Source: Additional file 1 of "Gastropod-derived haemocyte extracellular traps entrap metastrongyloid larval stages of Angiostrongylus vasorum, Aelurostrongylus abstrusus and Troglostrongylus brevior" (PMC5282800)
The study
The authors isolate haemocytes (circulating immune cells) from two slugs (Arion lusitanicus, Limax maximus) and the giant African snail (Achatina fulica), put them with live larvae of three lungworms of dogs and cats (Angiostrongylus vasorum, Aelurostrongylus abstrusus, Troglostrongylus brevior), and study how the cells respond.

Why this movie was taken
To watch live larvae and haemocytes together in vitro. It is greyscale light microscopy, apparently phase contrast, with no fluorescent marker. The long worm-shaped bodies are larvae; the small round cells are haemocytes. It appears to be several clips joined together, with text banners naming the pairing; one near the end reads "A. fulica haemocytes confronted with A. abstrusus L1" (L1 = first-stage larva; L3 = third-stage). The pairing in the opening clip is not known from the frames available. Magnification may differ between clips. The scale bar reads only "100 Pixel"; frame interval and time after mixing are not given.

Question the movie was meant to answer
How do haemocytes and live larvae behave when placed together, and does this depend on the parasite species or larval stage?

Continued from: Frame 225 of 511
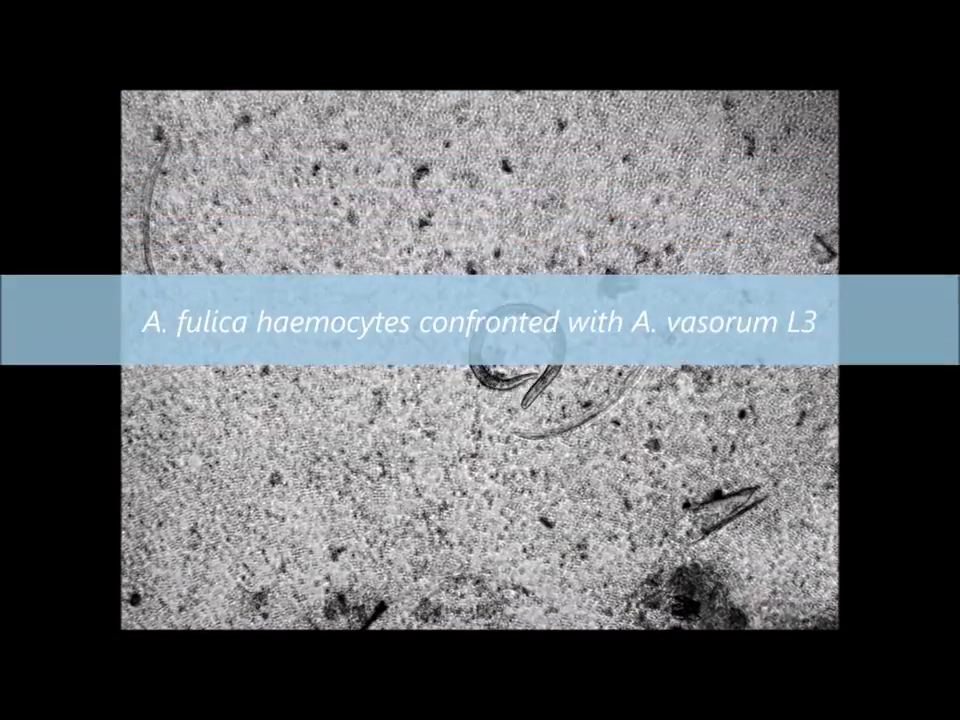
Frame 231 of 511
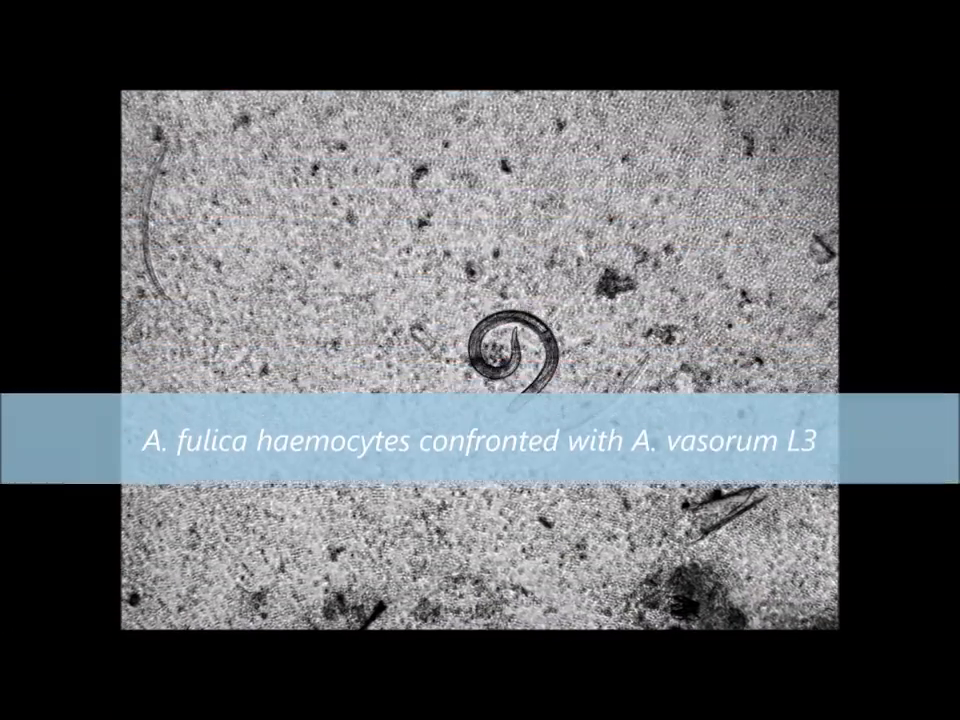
The *A. vasorum* L3 winds from a closed loop into a spiral, so the haemocytes are not preventing strong, coordinated bending. Its inner end, which had pointed across the loop, turns further inward until the tip stands near the centre, and the outer coil narrows slightly. The banner hides part of this turn, but the tip keeps shifting once exposed. Continued shortening of the muscles along the concave side would produce this; the larva is tightening one bend, not alternating bends as the L1 did.

The coil now encloses a small group of dark, rounded bodies against its inner flank, probably the clump seen earlier. They look granular enough to be haemocytes, but their number cannot be compared reliably across the hidden stretch. The inner tip sweeps past them, and the outer flank stays largely bare. The worm is therefore curling around this material rather than being visibly encapsulated by it. Whether contact with the cells provokes the coiling, or it is spontaneous, remains open.

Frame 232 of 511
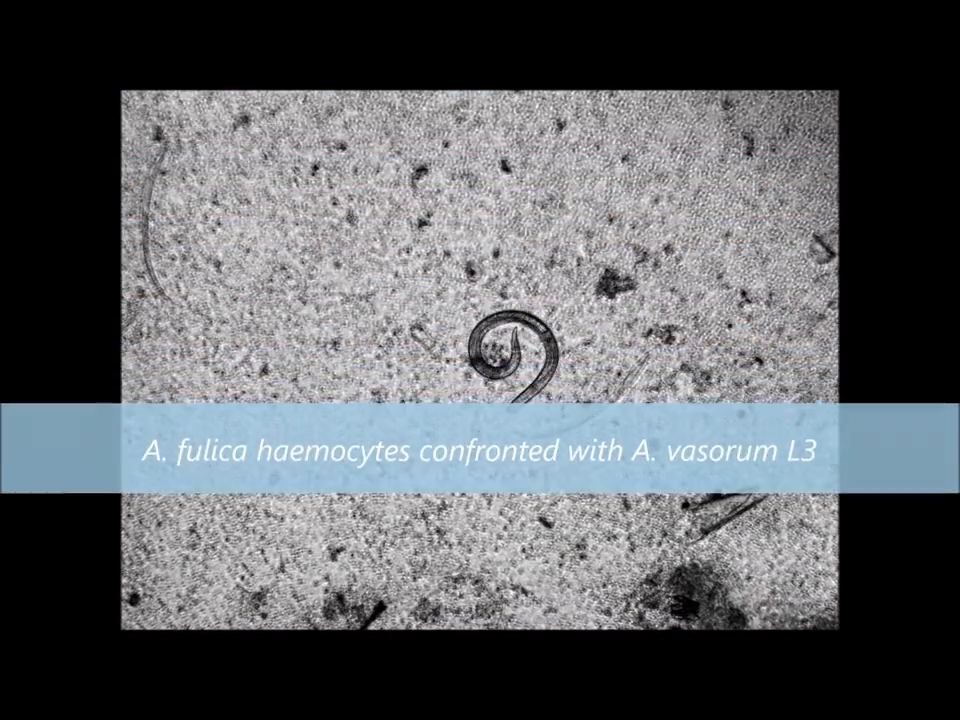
The *A. vasorum* L3 holds its spiral with no visible change: the inner tip still stands near the centre, and the dark, rounded bodies it encloses keep their number and places as far as can be resolved. Over a single frame step this is too short to mean that the larva has tired, come to rest or been restrained by haemocytes; a bend held by steady muscle tone would look the same.

The only difference is that the sliding banner uncovers slightly more of the outer arm of the coil, which carries no obvious attached cells. That agrees with the mostly bare flank seen before, though the rest of this end is still hidden. The motionless pale strands nearby are also unchanged, so they remain possible shed cuticles or dead larvae.

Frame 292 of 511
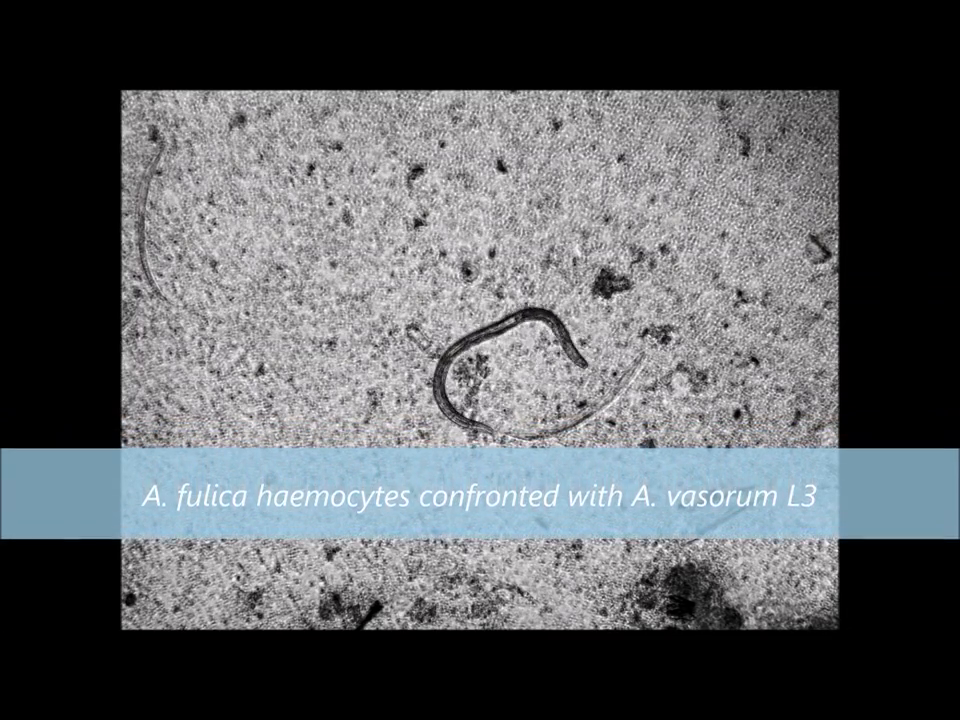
The *A. vasorum* L3 tightens, then undoes its coil, so the haemocytes are not locking it in place. It first cinches into a small ring around the dark, rounded bodies with both ends sticking out, then opens through a single crossing loop into a wide arch. The free end curls inward once more before swinging outward, leaving a slight reverse bend in that arm. Relaxation of the concave-side muscles, with shortening on the opposite side, would produce this; it weakens my earlier contrast with the L1's alternating bends.

The enclosed clump is probably made of haemocytes. It moves about two body widths relative to the background, following the larva's flank as the ring opens, and then looks looser and broader, with a string of cells trailing toward the tapered end. The worm may have squeezed and pushed it, or dragged it by weak adhesion; some of the extra cells may simply have been hidden under the coil. In another snail, haemocytes gather in the concavity of *A. vasorum* larvae without killing them (PMC7077054), and this clump lies in the same place. No cells visibly spread over the cuticle.

The near tip now meets the pale strand, which stays put, so this is new contact and not proof of attachment.

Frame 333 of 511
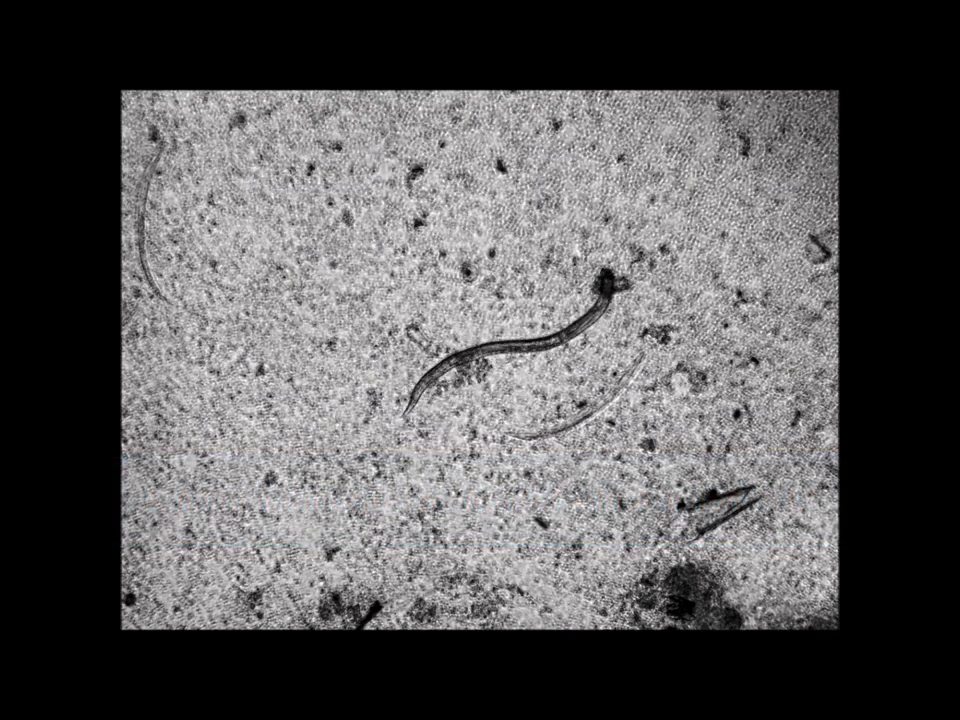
The *A. vasorum* L3 straightens from its arch into an S, now bending in opposite directions along its body at once, so its nerves and muscles still coordinate well beside the haemocytes. After one brief inward curl, its blunter end, probably the head, swings outward, curves up and meets a separate dark clump, where the tip stays overlapped. In nematodes, this posture comes from longitudinal muscles shortening on one side in front and on the other side behind.

The sharply tapered end, probably the tail, pulls free of the pale strand without moving it, so their contact was not attachment. The probable haemocytes beside it split in behaviour: the main clump keeps its place while the worm shifts against it, but the smaller string of cells trails after the tail by two to three body widths. It lies on the side the tail is leaving, so it is drawn along and not pushed, which fits weak, patchy adhesion, although the wake of the moving tail could also carry loose cells.

The clump at the head looks darker mainly because the worm overlaps it, so this is not evidence of recruitment. The larva brought itself to this material; whether the tip sticks there, or merely probes it, is not yet clear.

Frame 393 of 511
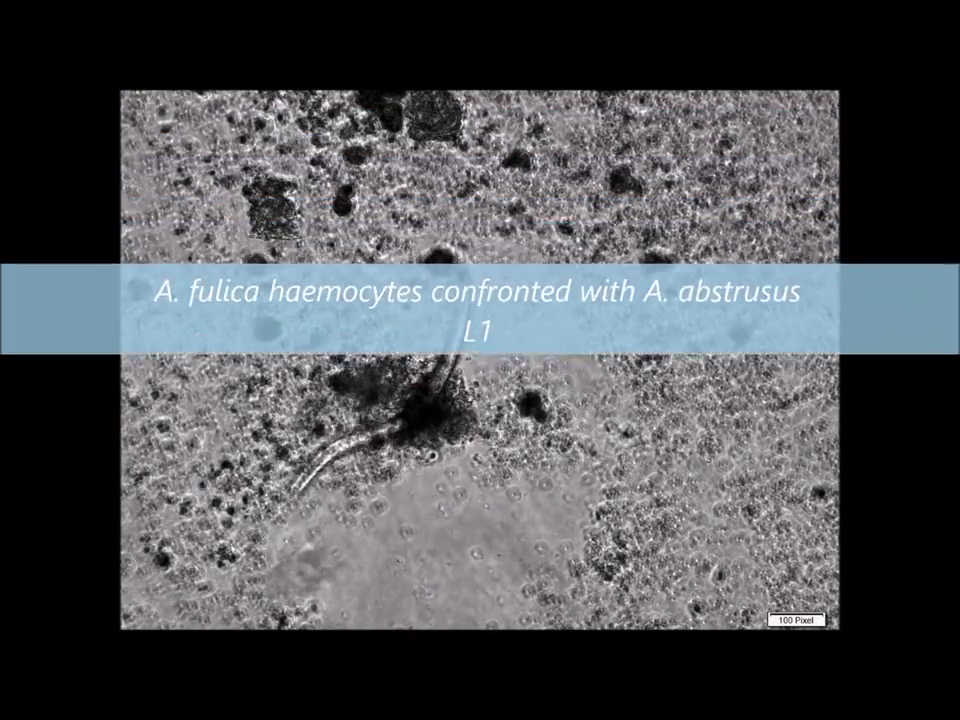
A clear restraint-like pattern appears for the first time: the newly shown larva, named as *A. abstrusus* L1 with *A. fulica* haemocytes, is gripped at mid-body by a dense dark aggregate, probably of haemocytes, while both ends stay free. Its ends flex strongly. One swings from a hook to nearly straight, leans outward, then returns; the other uncurls, sweeps across the bare area and swings back toward the cells. The aggregate's dark core rocks slightly with these strokes while neighbouring clumps stay fixed, and the worm bends around this middle without leaving it. That suggests adhesion or partial encapsulation, though sticky debris could also hold it, and the aggregate formed before this clip.

Bare patches lie within reach of the thrashing ends. The larva may have swept cells away, or the cells may have gathered into the clump; neither process is seen.

Before the switch, the *A. vasorum* L3 straightens out of its S and slides its head across and beyond the dark clump, which stays behind, so that head was not stuck to it.

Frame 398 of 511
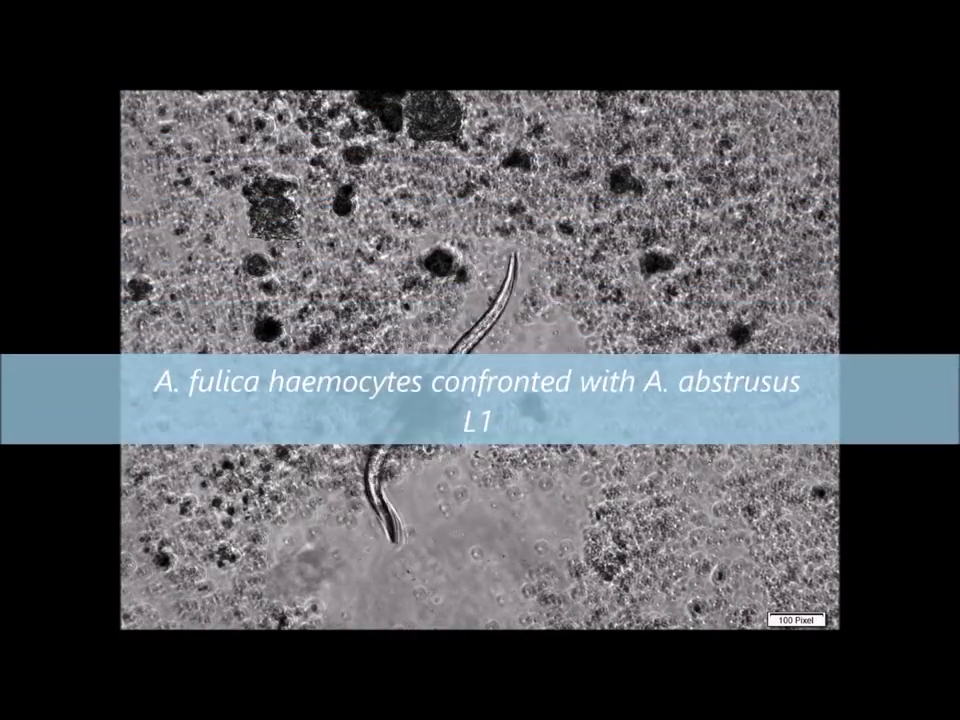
The *A. abstrusus* L1 bends hard on either side of the aggregate but does not pull free, so its muscles still work while its middle seems held. The lower end swings from over the neighbouring cells down into the bare area, then flexes further so that its tip recurves. The opposite end leans away from the dark clump it had curved beside and straightens. Both ends move toward the same side, presumably as longitudinal muscles there shorten and the opposing ones lengthen.

The aggregate's lower fringe, including a round cell at its edge, stays put while visible, and neither end clearly lengthens at the other's expense, so the worm shows no obvious sliding through. The banner then covers the grip itself, so continued adhesion is inferred.

As the banner passes, a cell-poor patch appears around the upper end too. Bare zones within reach of both ends fit sweeping by the larva, but no cells are seen being displaced or recruited.

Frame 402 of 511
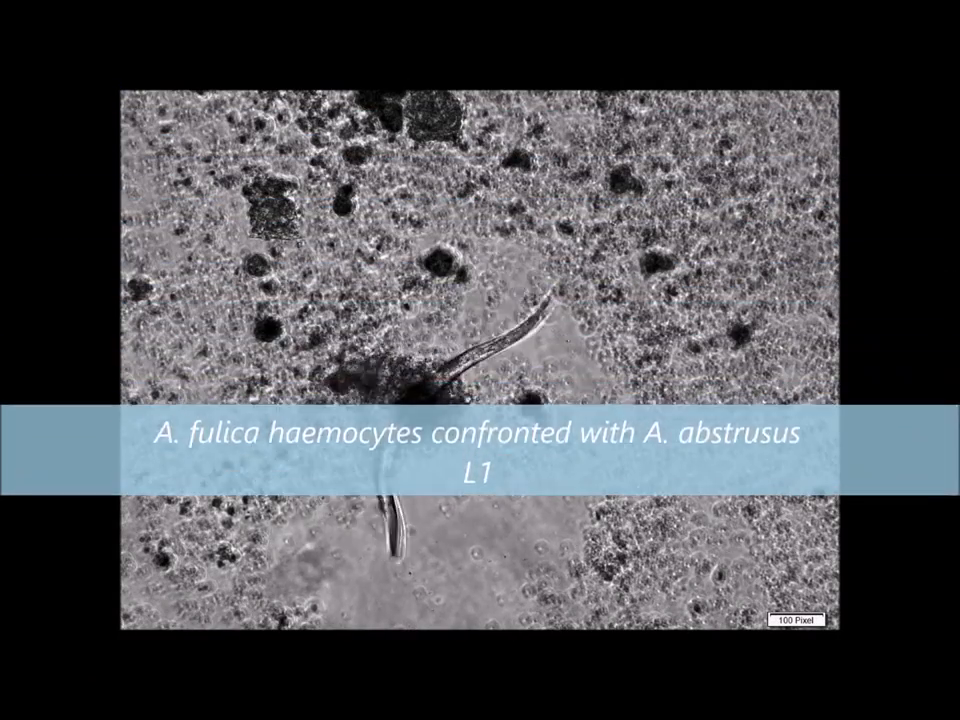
The *A. abstrusus* L1 thrashes through a quick reversal but remains held at mid-body. Both ends first swing toward the side with more cells, the upper tip recurving beside its dark clump and the lower end straightening outward. They then whip back together in the largest step, pause briefly, and bend a little further. This probably reflects alternating longitudinal muscle shortening on the two sides of the body, so the larva still has working nerve and muscle.

The aggregate comes back into view as the banner slides past, still dark and dense where the upper body emerges. That supports the continued grip I could only infer before. The free upper part keeps roughly the same length, so there is no sign of slippage, although the lower side of the grip is now covered.

The upper tip crosses the cell-poor patch to its far border, so this bare zone lies within its sweep. That fits mechanical clearing by the worm, but the surrounding cells stay put, with none visibly displaced or recruited.

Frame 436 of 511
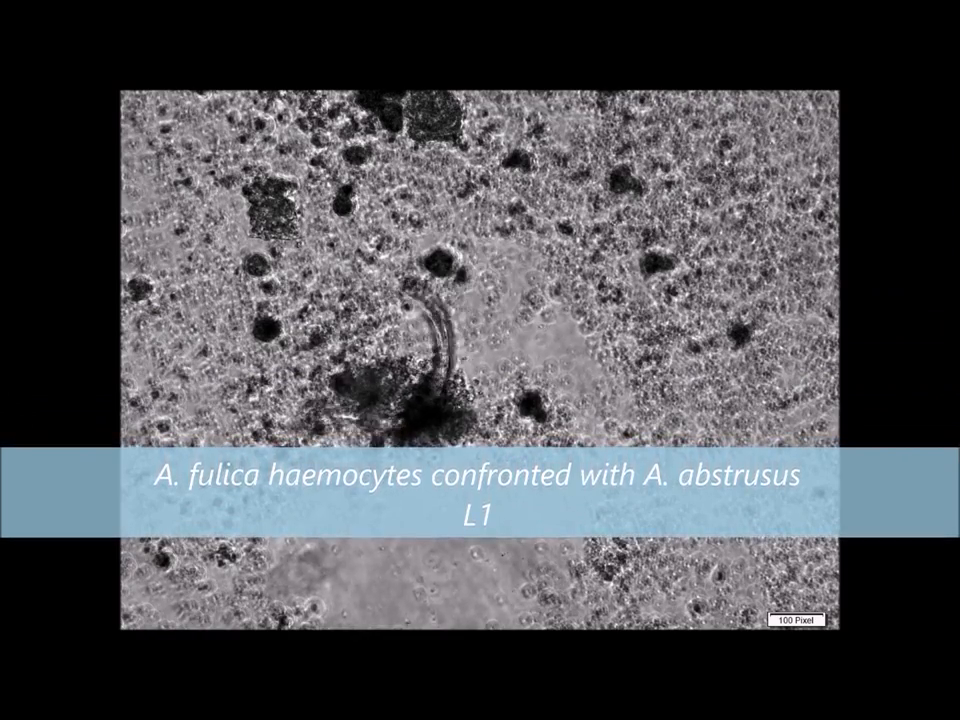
The *A. abstrusus* L1 keeps thrashing but still does not escape the aggregate, so its mid-body appears held while its nerves and muscles remain active. The upper end makes about two back-and-forth strokes: it rises to the separate dark clump, swings back across the cell-poor patch, straightens, then hooks toward the clump again. Alternating longitudinal muscle shortening on the two sides would do this. The lower end is mostly hidden, but where glimpsed it has changed sides, so it is flexing too.

The upper tip reaches the edge of the clump and leaves without dragging it, so brief contact with this material, perhaps haemocytes, does not stick. The mid-body aggregate differs: it stays around the worm through each stroke. Its outline shifts slightly while nearby cells stay put, which suggests the larva tugs a compliant, adherent mass.

No cells are visibly recruited, and the bare patch keeps its border. This looks like persistent tethering rather than progressive encapsulation or killing.

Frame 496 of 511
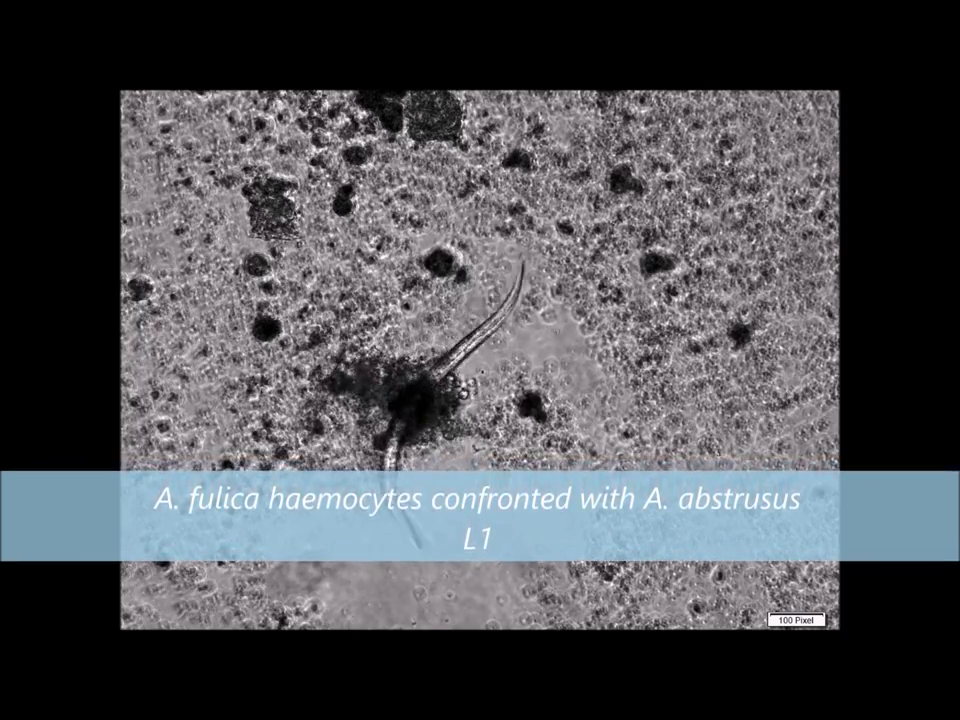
The *A. abstrusus* L1 keeps thrashing with no visible weakening and still cannot shed the aggregate. Its upper end sweeps into the bare patch, returns to the separate dark clump, and repeats this before swinging out again. The lower end, partly visible through the banner, mostly swings to the same side, so the body flips between opposite C-shaped bends. On the way back to the cell-rich side it turns first, leaving the body briefly S-shaped until the upper end follows. Muscles on alternating sides are presumably shortening in sequence across the grip, so nerve signalling through the held middle is probably intact.

The aggregate's dark core rocks with these strokes by about half a body width, while neighbouring clumps and most of its own paler side lobe stay near their places. It moves away from the bare patch when the lower end swings into that patch, and back again when this end returns to the cells, as the middle of a flexing body would. The core therefore clings to the worm more firmly than to the glass, unlike the cells the *A. vasorum* L1 slid past. Adhesive haemocytes, perhaps with sticky extracellular material, could form such a collar. It does not visibly spread along the body, so this remains local attachment without immobilisation or killing.

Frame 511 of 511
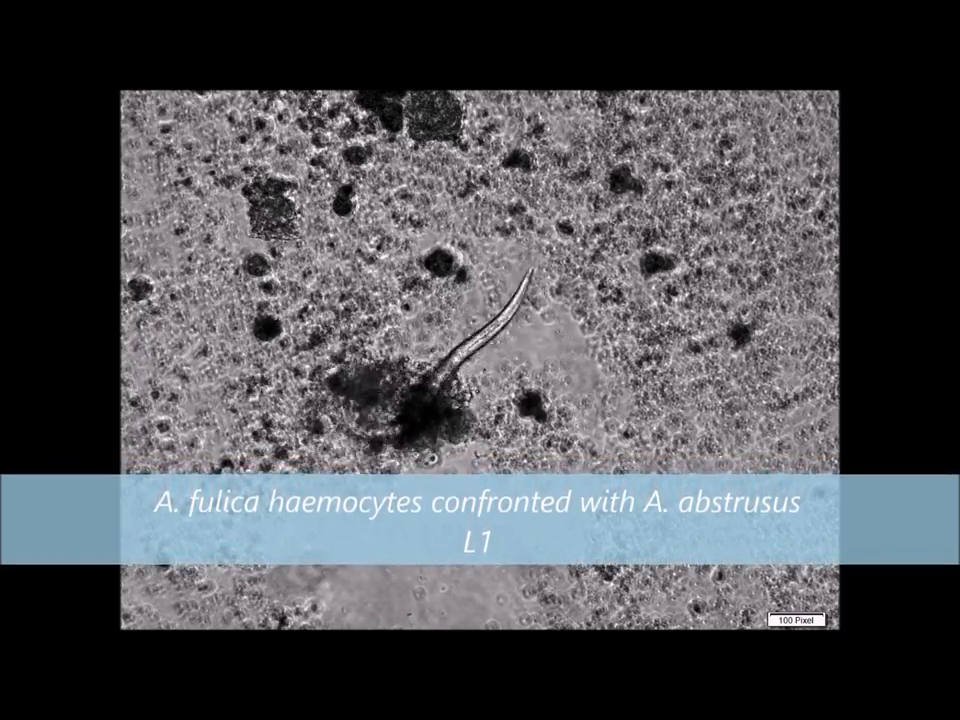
The *A. abstrusus* L1 is still thrashing hard when the movie ends, gripped but not immobilised. Both ends first bend toward the bare patch and waver there. In the fastest phase, late in the interval, the lower end sweeps across to the opposite, cell-rich side while the upper end swings back. The lower end finally seems folded up among cells beside the aggregate. Alternating longitudinal muscle shortening would drive this flip.

The aggregate does not move as one unit, which refines my collar idea. Its dark core shifts away from its paler side lobe, which stays near its place, and looser material shows between them. The core probably adheres to the cuticle, whereas the lobe may be anchored to the glass or neighbouring cells. The same gap opened and closed in earlier strokes, so the link between them stretches and recovers instead of tearing.

No cells are visibly recruited. The movie thus shows local haemocyte attachment without killing, but one larva per pairing cannot establish a difference between species or stages.

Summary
Gastropod haemocytes, too small to engulf a nematode singly, can adhere and aggregate, while the larva's muscles work against a tough, pressurised body wall. In other molluscs such adhesion leads to encapsulation; in another snail, haemocytes surround *A. vasorum* larvae without killing them (PMC7077054). Here attachment varied across three clips of *A. fulica* haemocytes, without visible recruitment or killing.

The *A. vasorum* L1 (start to 191) thrashed through repeated bends. Clustered haemocytes mostly kept their places while the body slid past, so they were probably attached to the glass or one another. Loose round cells were swept up to about three body widths (163–182), and one haemocyte beside fine strands was shifted back and forth. The worm's hooked end flexed freely, yet the nearest loop of the tangle moved with its strokes.

The *A. vasorum* L3 (191 to about 356) curled, spiralled around a probable haemocyte clump (225–240), reopened by 292, straightened into an S by 333 and slid its head past a second clump by 352. The first clump followed its flank by about two body widths during uncoiling, and a string of cells later trailed its tail.

The *A. abstrusus* L1 (about 350–511) was held at mid-body by a dense aggregate, probably of haemocytes. Both ends kept flexing; the aggregate's core rocked with the body, repeatedly parting from and rejoining its fixed side lobe.

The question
The movie answers partly. Haemocytes and live larvae coexist in close contact, and local attachment does not stop movement. The *A. vasorum* L1 slides past fixed haemocytes and knocks loose ones aside (37–191). The L3 coils and uncoils with at most weak, patchy attachment (225–352). Only the *A. abstrusus* L1 looks firmly tethered, yet it thrashes to the end.

This hints at a dependence on species, but cannot establish it. Each pairing follows one main larva, cell density and magnification seem to differ, and time after mixing is unknown. The stage comparison has the same limits. The movie shows no *T. brevior*, slug haemocytes, larva-free control or formation of the aggregates.

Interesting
1. The *A. abstrusus* aggregate holds only the mid-body, and its core follows the worm by about half a body width while the side lobe stays (364–511). The core may adhere to cuticle, with thrashing shearing cells off the faster-moving ends. Moderately sure of the grip, unsure of the cause. Test: compare attachment along active, drug-paralysed and dead larvae.

2. Cell-poor patches lie within reach of both *A. abstrusus* ends (364–511). No clearing is seen there, but the *A. vasorum* L1 does sweep loose cells away in a single stroke (163–182), so sweeping is plausible. Cells gathering into the aggregate or uneven settling remain possible, especially where the bare area extends beyond the worm's reach. Low to moderate confidence. Test: track labelled haemocytes from mixing, with moving and paralysed larvae.

3. Fine strands beside the *A. vasorum* L1 bend with its strokes, near a haemocyte that is stretched and shifted about a body width (84–178), but do not restrain it. They could be DNA traps too few or compliant to hold it, or mucus; trap-like fibres have been described when *A. fulica* haemocytes meet this larva (PMC13405181). Low confidence. Test: stain for DNA and histones, add DNase, and measure strand loss and larval movement.

